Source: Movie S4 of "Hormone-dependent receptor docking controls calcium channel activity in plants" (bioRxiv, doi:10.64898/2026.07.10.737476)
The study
The authors ask how the auxin receptor AFB1 is linked to the rapid calcium influx that auxin causes in root cells. They use an engineered receptor, ccvAFB1, that responds only to a synthetic auxin, cvxIAA, and not to the plant's own auxin.

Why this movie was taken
To film the receptor together with ARO2, a protein known to be part of a calcium channel complex, in living Arabidopsis root epidermal cells. Left: ccvAFB1-mScarlet (magenta). Centre: ARO2-GFP (green). Right: the two merged. All three panels show the same field, apparently the surface of one elongated cell. Spinning disk microscope; the two colours were taken one after the other. The caption does not state the treatment; the related figure uses 500 nM cvxIAA, so this is probably a treated root. The printed clock runs from 0 to about 92 s over 31 frames (about 3 s apart; the caption says 2.5 s). Scale bar 5 µm. A sister movie with CNGC14-GFP has the same layout; the file label points to the ARO2 one.

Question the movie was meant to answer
How are the receptor and ARO2 signals distributed at the cell surface over time, and how do the two patterns compare?

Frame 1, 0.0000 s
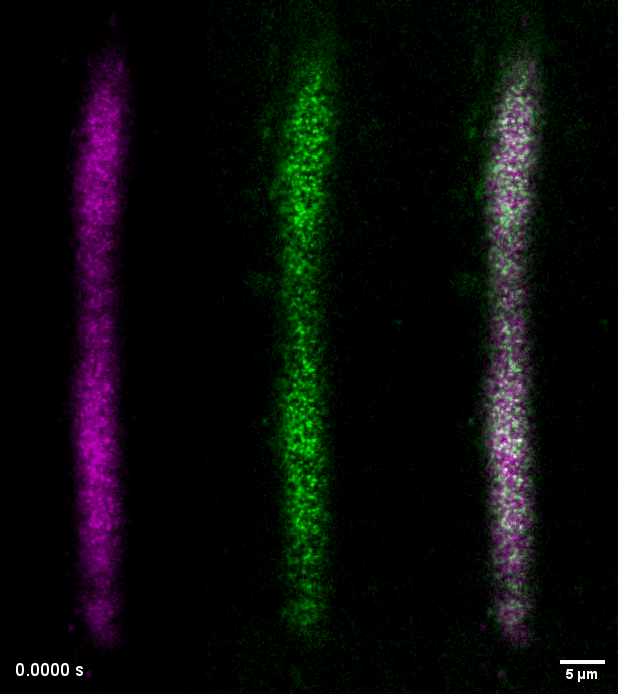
This root epidermal cell has two parts of a fast auxin-to-calcium pathway in the same thin layer at its surface. AFB1 is an F-box auxin receptor which, unlike its nuclear relatives, is known to be largely cytoplasmic (PMC11427834). It is needed for the calcium influx that follows auxin within seconds, an entry that depends on the plasma membrane channel CNGC14. ARO2, an armadillo-repeat protein, belongs to such a channel complex. How a soluble receptor reaches a membrane channel is the open question. The engineered ccvAFB1 lets cvxIAA activate this receptor without directly engaging the native ones.

At the start, ARO2-GFP is concentrated in dense, fine puncta, as expected if it is clustered at the membrane. ccvAFB1-mScarlet looks broader, so much of it is probably cytoplasm just beneath the membrane, but on this layer sits a fine grain with about half the contrast of ARO2's. The grain is not random: about 44% of ARO2 puncta have a receptor peak within 0.2 µm, against about 16% if the patterns are displaced. Part of the receptor is therefore already concentrated where ARO2 is, either bound there or following the same surface relief. Both proteins fade together midway and at the ends, probably where the curved surface leaves focus. With treatment unstated, this cannot be called a resting state.

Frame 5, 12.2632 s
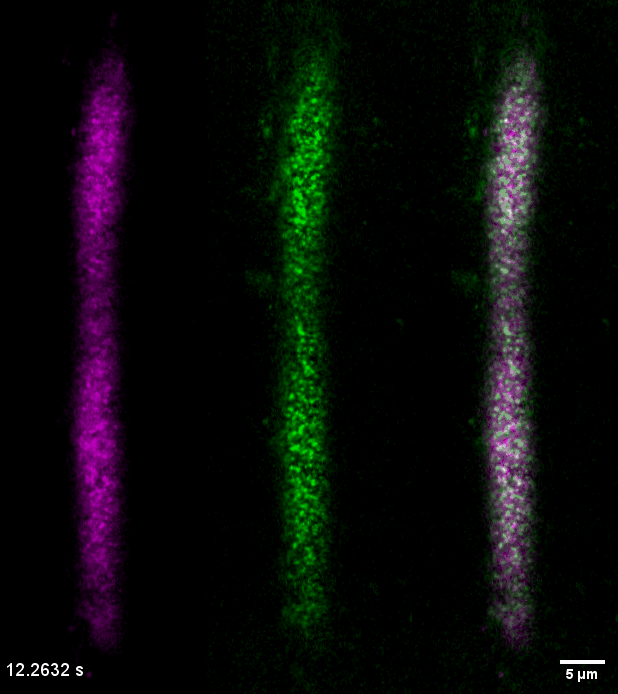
The cell keeps both proteins in the same arrangement over these 12 s, including a shared fine pattern. Neither shows a sustained gain or loss at the surface: receptor and ARO2 signals end within about 2% of where they began. ccvAFB1-mScarlet has low contrast over a broad cytoplasmic layer, but its brighter points recur. A receptor focus just below mid-cell near one edge, and another above mid-cell, stay in place throughout, and both sit on ARO2-GFP puncta. The match across the whole surface is as strong at 12 s as at the start, and vanishes if one pattern is displaced.

The receptor is therefore not gathering at ARO2 sites now; a fraction is already there. Auxin-triggered calcium entry is known to begin within seconds, so if cvxIAA is present, recruitment may have preceded filming. Local membrane relief shared by both proteins is the main alternative to binding.

Much of the fine ARO2 texture still changes between time points, although some groups, such as one midway along the cell, recur. Clusters may be moving or exchanging molecules, but most are too crowded to follow at 3 s intervals, and noise or slight focus changes also alter them.

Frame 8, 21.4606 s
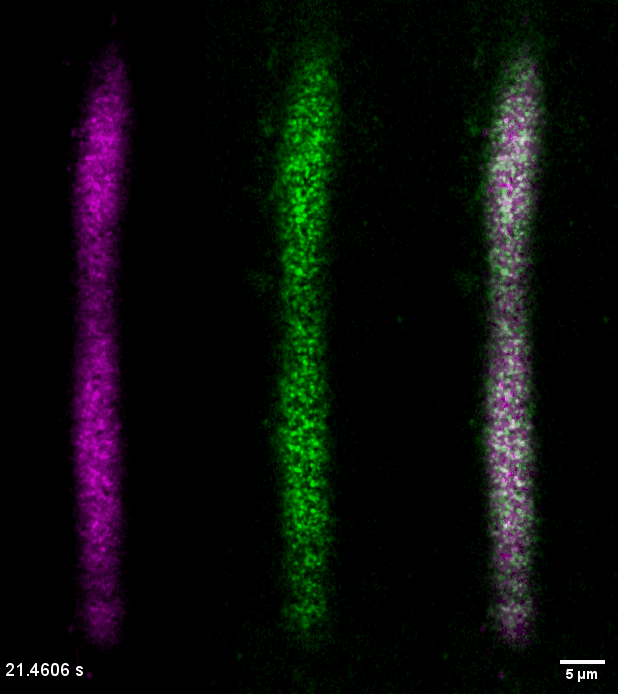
Some ARO2 at this cell's surface is held in place for many seconds while the pattern around it keeps changing, and receptor is held with it at some of these sites. One bright ARO2-GFP group in the upper part of the cell stays at about the same site throughout these 9 s, as does a smaller, sharper spot nearby, closer to mid-cell. The mid-cell group that recurred earlier has faded into the general texture by 21.5 s. Slow lateral movement is common for plant plasma membrane proteins, partly because the cell wall and cytoskeleton restrain them (PMC6601011), and ARO2 tethered to a channel complex could share it. A site can also stay bright while its molecules exchange.

ccvAFB1-mScarlet keeps a weaker focus at the smaller spot throughout, and others on ARO2 puncta just below mid-cell near one edge and in the lower half. At the large upper group it shows only a modest, broad excess. Local receptor enrichment is thus persistent at some ARO2 sites and weak at others, which fits a bound fraction over a larger cytoplasmic pool. Shared membrane relief could contribute. ARO2 rises by about 13% and the receptor by about 5%, probably because more of the surface enters focus.

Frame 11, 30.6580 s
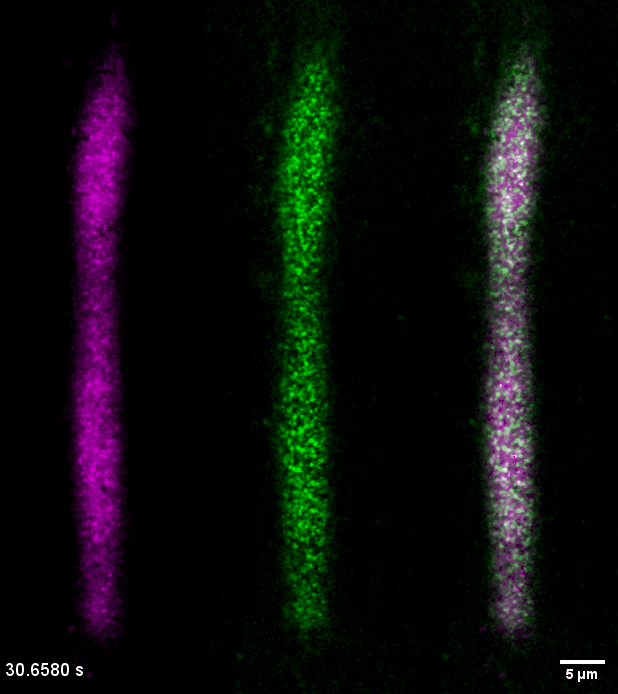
The long-lived ARO2 sites in this cell do not all turn over together. The bright ARO2-GFP group in the upper part loosens by 30.7 s, when it stands less clear of the surrounding puncta. The smaller spot nearer mid-cell remains distinct to the end of these 9 s, and ccvAFB1-mScarlet keeps a focus there, weaker at 30.7 s. A second shared focus, just below mid-cell near one edge, also persists. Because one group loosens while a neighbour holds, local dispersal or exchange is a better explanation than focus alone.

ccvAFB1-mScarlet otherwise forms a broad layer interrupted by a few small dark gaps, including one just below the bright upper region that is clearest in the last two time points and another opening in the lower half. ARO2 shows no consistently matching gaps. Organelles pressed into the cortical cytoplasm would probably exclude a soluble receptor in this way while leaving membrane ARO2 in place. The receptor thus appears as two populations: a cytoplasmic layer that flows around obstacles, and a smaller fraction concentrated at ARO2 sites. Receptor signal rises by about 12% and ARO2 by about 5%, but their local match does not strengthen, so this looks like a shift of focal depth rather than recruitment.

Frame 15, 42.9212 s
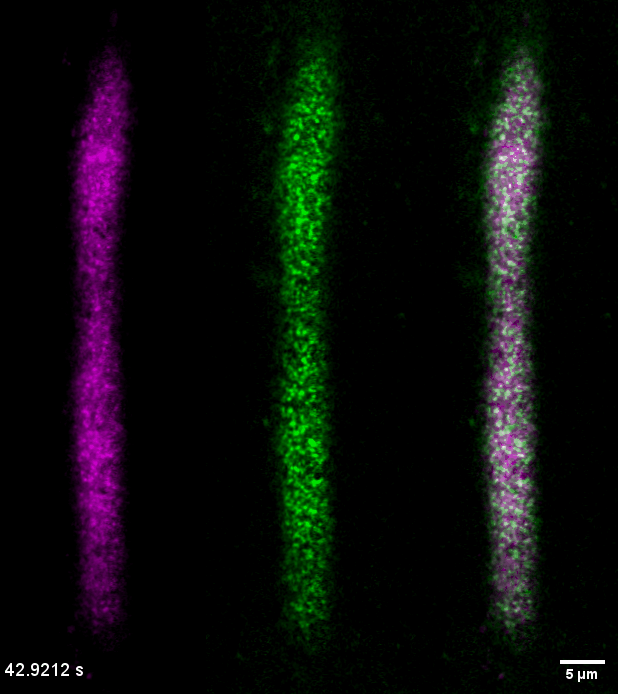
Something in this cell holds the receptor out of the same small patches of cortex for many seconds. One dark gap in ccvAFB1-mScarlet, in the lower half of the cell, stays at nearly the same site throughout these 12 s. The gap below the bright upper region also stays in place, changing shape. Streaming cargo would usually have moved on, so a paused or anchored organelle is more likely. A soluble receptor pool flowing around such an obstacle still fits, and ARO2 shows no matching persistent hole.

Less than 1 µm above the lower gap, ARO2-GFP keeps a bright punctum through the same interval while much of the surrounding fine pattern changes. Here the receptor does form a matching focus, present at every time point and at the same place. Similar pairs persist just below mid-cell near one edge and near the lower end. Other ARO2 puncta, including one at mid-cell, have almost no receptor excess. That unevenness argues against leakage of GFP signal into the receptor image, and suggests that ARO2 sites differ in how much receptor they hold. It does not show direct binding, because both proteins could follow the same structure in the membrane or cortex.

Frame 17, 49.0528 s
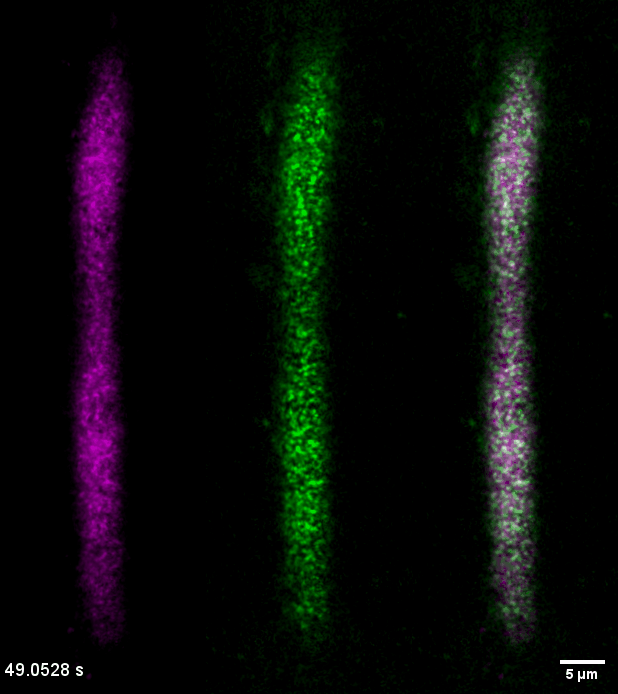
The cell keeps its local sites while both layers dim together. Between 42.9 and 49.1 s receptor signal falls by about 14% and ARO2 by about 9%, along the whole cell, so the surface is probably moving slightly out of focus. The fine patterns of the two proteins still match as well as before.

In the lower half, the edge punctum just above the receptor gap stays visible in ARO2-GFP and ccvAFB1-mScarlet, although it merges more with its surroundings in ARO2. A shared focus just below mid-cell near one edge also remains, as does a pair near the lower end of the cell. Other ARO2 puncta change independently, which fits cluster dispersal or exchange with the surrounding membrane, with noise contributing.

The ccvAFB1-mScarlet gaps become shallower, but the lower one can still be recognised at the same site, and dark points remain around the upper one. If they mark organelles in the cortical cytoplasm, these have not clearly left; with the focus shifting, a shallower gap does not show that receptor has refilled the space. The paired foci outlast this shared dimming, so they are more than single-frame coincidences, although what holds receptor and ARO2 together there is untested.

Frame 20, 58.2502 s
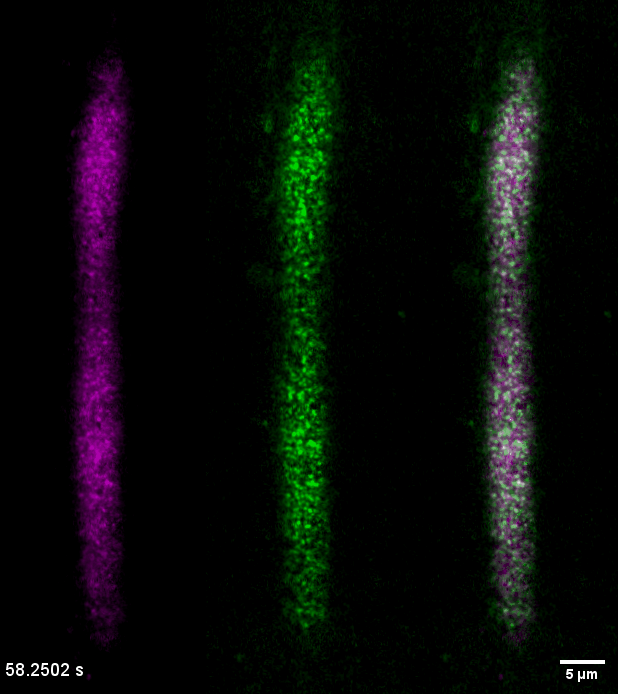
ARO2 continues to be held at fixed sites in this cell, and receptor is held at several of them. Just below mid-cell, an ARO2-GFP cluster near one edge keeps its position from 52.1 to 58.3 s. This is not a newly formed site: ARO2 has been bright there since the start, and it is now more prominent. Retention therefore includes sites that last about a minute, while the finer pattern around them keeps changing. ARO2 bound to slowly moving membrane complexes could produce this, although molecules may exchange while a site stays bright.

ccvAFB1-mScarlet shows a modest excess at that cluster and stronger foci elsewhere. The clearest is near the lower end of the cell, where a bright receptor spot sits on an ARO2 punctum throughout these 9 s. Others persist on ARO2 just below mid-cell near the opposite edge and in the lower half. Around them the receptor remains a broad layer.

The dark point above mid-cell at 58.3 s lies where the earlier upper gap was, so the same obstacle has probably remained rather than a new one arriving. Receptor and ARO2 signals fall by about 10% and 8%; their shared timing points to focus and is no evidence of receptor release.

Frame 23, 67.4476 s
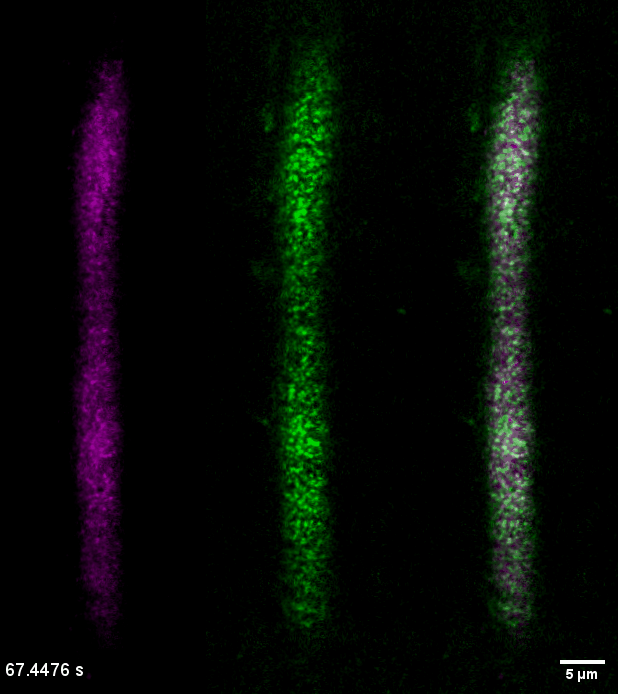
ARO2 is still held locally in this cell, and one shared site now loses both proteins. An ARO2-GFP group at the lower end of the bright upper region keeps its site through all four time points, from 58.3 to 67.4 s, and the group near one edge below mid-cell also stays recognisable. In contrast, the small spot between the upper region and mid-cell, bright since early in the movie, weakens, and the receptor focus there fades with it. Coupled loss would fit a complex dispersing or leaving the membrane, although one site is weak evidence.

ccvAFB1-mScarlet is only modestly enriched at the two lasting ARO2 groups, but it keeps sharp foci on ARO2 near the lower end and just below mid-cell near the opposite edge. The dark point above mid-cell persists at the same site, so it is probably a real obstacle excluding cytoplasmic receptor.

The receptor signal drops by about 20% along the cell, while ARO2 stays level. Bleaching of mScarlet may contribute, but receptor has risen as well as fallen in this movie. An optical plane moving outward, away from cortical cytoplasm and toward the membrane, would also lower receptor more than ARO2. Loss from the cortex cannot be excluded; nothing suggests net recruitment.

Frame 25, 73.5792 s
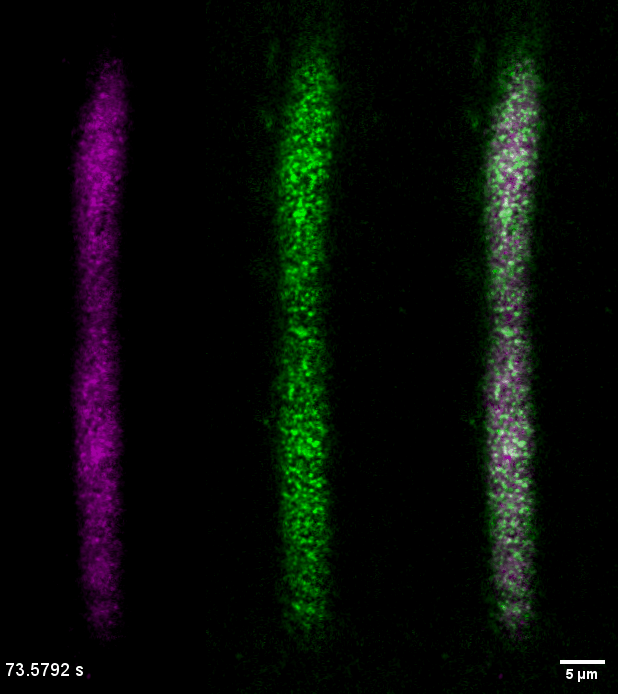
The cell is still holding ARO2 at a few sites while the fine pattern around them rearranges. The ARO2-GFP group at the lower end of the bright upper region is still in place at 73.6 s, and a spot at mid-cell keeps its position and becomes more distinct. ARO2 may be gathering there, but the puncta look crisper along much of the cell, so a small focus change could sharpen them too.

ccvAFB1-mScarlet shows no sharp focus at these two sites. It does keep foci on other ARO2 puncta, including one just below mid-cell near one edge and one near the lower end. Receptor enrichment therefore does not simply follow how bright an ARO2 cluster is; sites may differ in composition, or only some may lie where receptor can bind. The gap above mid-cell opens into a clear slit, while the dark point lower down becomes shallower and shifts slightly. Both fit organelles moving in receptor-filled cortical cytoplasm.

Receptor and ARO2 signals both strengthen, by about 19% and 15%, along the whole cell. Bleaching does not reverse, so a change in focus or surface position must have contributed to the preceding dimming. The local match between the proteins stays the same, so this shared rise is poor evidence of recruitment.

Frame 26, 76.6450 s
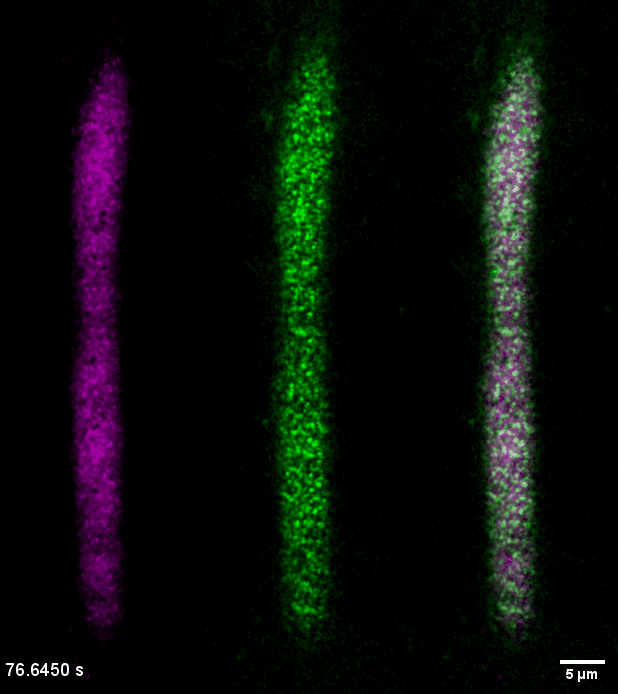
The ARO2 site at the lower end of the bright upper region is loosening. Its compact ARO2-GFP group has broken into several smaller puncta at the same place, and the mid-cell spot also persists but is less distinct. This weakens the idea that ARO2 was gathering at either site. Clusters may be splitting or exchanging molecules while something still holds them locally, but a small focus change could produce the same loss of compactness.

ccvAFB1-mScarlet is about 16% brighter, against about 5% for ARO2, while the slit above mid-cell has become a few separate dark points and similar points appear further down. Sharper gaps within a brighter receptor layer would fit an optical plane lying slightly deeper in the cortical cytoplasm, with small organelles excluding the receptor. At the loosening ARO2 site the receptor becomes locally dimmer, partly because these dark points lie beside it. Elsewhere its foci stay on ARO2 puncta, including one just below mid-cell near one edge, and the overall match is unchanged. The general gain is therefore better read as more cytoplasm in view than as new recruitment.

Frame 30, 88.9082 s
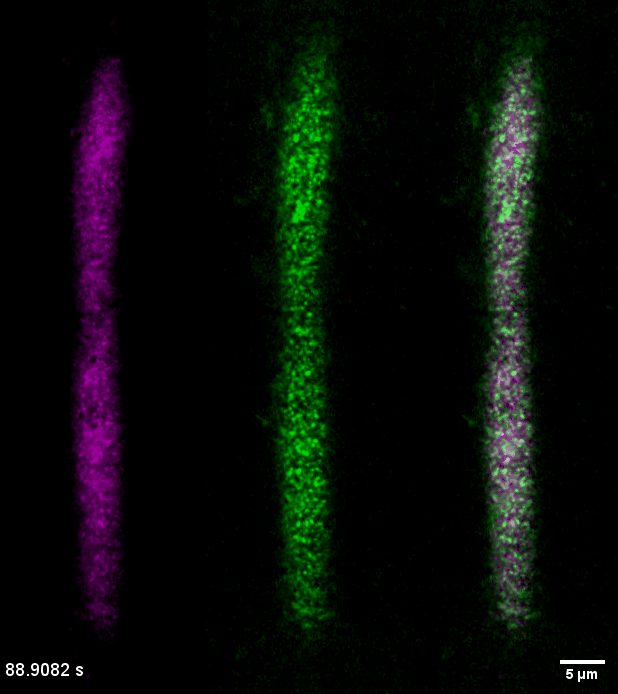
ARO2 returns to a dense cluster at a site where it had loosened. The group at the lower end of the bright upper region is still split into small puncta at 79.7 s, draws together by 85.8 s, and by 88.9 s is one of the most compact ARO2-GFP patches in the cell. The same place has carried bright ARO2 since the movie began and loosened once before, around 31 s, so it appears to lose and regain density rather than form anew. A lasting anchor, perhaps a channel complex or cell wall contact, could keep recapturing ARO2, although chance crowding is possible. Focus alone is unlikely, as neighbouring puncta do not brighten equally. A single punctum higher up also stays put.

ccvAFB1-mScarlet forms no sharp focus at the cluster, but it is not indifferent: from near its surroundings at 79.7 s, receptor there rises to about a quarter above them by 88.9 s. Gaps beside the site fade over the same time, so departing organelles may explain part of this. Receptor foci also remain on ARO2 puncta near mid-cell.

Total receptor falls by about 11% and ARO2 by 9%, probably through focus. A dark point just below mid-cell persists, fitting a paused organelle.

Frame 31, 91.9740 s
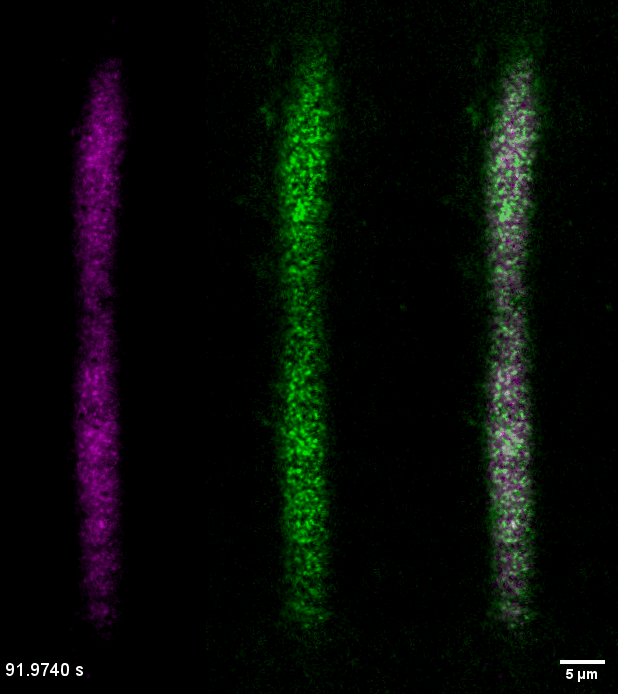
The ARO2 anchor site in this cell holds to the end of the movie. The dense ARO2-GFP group at the lower end of the bright upper region keeps its position and stays compact, and the single punctum higher up also remains. Finer puncta between and below them rearrange, and those around mid-cell become weaker, probably because the surface there shifts slightly out of focus. A stable site within a changing population again fits local retention, with molecular exchange still possible.

ccvAFB1-mScarlet stays raised in and around the lasting cluster without a sharp focus, and keeps foci on the higher ARO2 punctum and on one just below mid-cell. The receptor bright point near the lower end also lies where receptor and ARO2 have been concentrated for most of the movie, so it is more than a momentary overlap. The dark point just below mid-cell persists, and a notch at the cell edge above it deepens, as expected if organelles displace cytoplasmic receptor.

Over 92 s the two fine patterns stay matched well above chance, without strengthening. The coupling is therefore already present when filming starts and is maintained. Whether it reflects receptor bound at channel complexes, or both proteins following the same surface structure, this movie cannot decide.

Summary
AFB1 is needed for the rapid calcium influx triggered by auxin. ARO2 belongs to a calcium channel complex. Both proteins lie in the same thin surface layer of this root epidermal cell. From 0 to 92 s ARO2-GFP forms dense puncta, as expected for membrane clusters. ccvAFB1-mScarlet has two components: a broad layer, probably cortical cytoplasm, and a lower-contrast set of foci that coincide with ARO2 puncta far more often than chance.

The fine patterns change, but many sites last tens of seconds. An ARO2 group at the lower end of the bright upper region recurs at one place throughout, loosening around 31 s and 77–83 s and dense again by 88.9 s. Receptor foci persist on ARO2 just below mid-cell near one edge and near the lower end. Small receptor gaps probably mark organelles; one in the lower half stays recognisable from about 31 to 77 s, shifting by about 1 µm. Both signals rise and fall together, mainly through focus.

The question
The movie answers much of this. The broad distributions differ, but the fine patterns match: their correlation is about 0.4 in every frame and near zero when one is displaced by 2 µm or more. About 42% of ARO2 puncta have a receptor peak within 0.2 µm, against 16% by displacement. Of 53 long-lived ARO2 sites, 37 also hold a lasting receptor focus, against about one in seven expected. The match is present at the start and does not grow, so recruitment itself is not filmed. In another movie of the study, ccvAFB1-mVenus in a cell treated with 500 nM cvxIAA also shows dwelling foci. Signal leakage is unlikely, since a bright neighbouring ARO2 spot gives almost no receptor signal and some ARO2 sites lack receptor. Shared membrane or cytoplasmic structure could contribute, as the CNGC14 movie shows some fine matching even in deeper cytoplasm. Without stated treatment, a before-treatment sequence or a control, the movie cannot show that cvxIAA causes the match or that the proteins bind.

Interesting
1. Receptor dwells at some ARO2 sites but barely at others: strong near the lower end, weak at the mid-cell cluster. Sites may differ in channel composition or receptor binding. Confidence is high in the match, low about binding. Free mScarlet, an unrelated membrane marker, an untreated control and energy transfer would test it.

2. ARO2 reassembles at one site (79.7–92 s), and local receptor rises with it. A wall contact, cytoskeletal element or channel complex might recapture both, although gaps closing beside the site may contribute. Confidence is moderate that the site persists, low about an anchor. Single-particle tracking, photobleaching recovery and cytoskeletal drugs would test this.

3. Receptor gaps have no consistent ARO2 counterpart. Organelles may exclude cytoplasmic receptor, making its local supply uneven. Receptor also ends about 26% dimmer while ARO2 ends unchanged, probably through bleaching plus focal depth; biological loss is not excluded. Organelle markers, varied exposure and z-stacks would separate these.

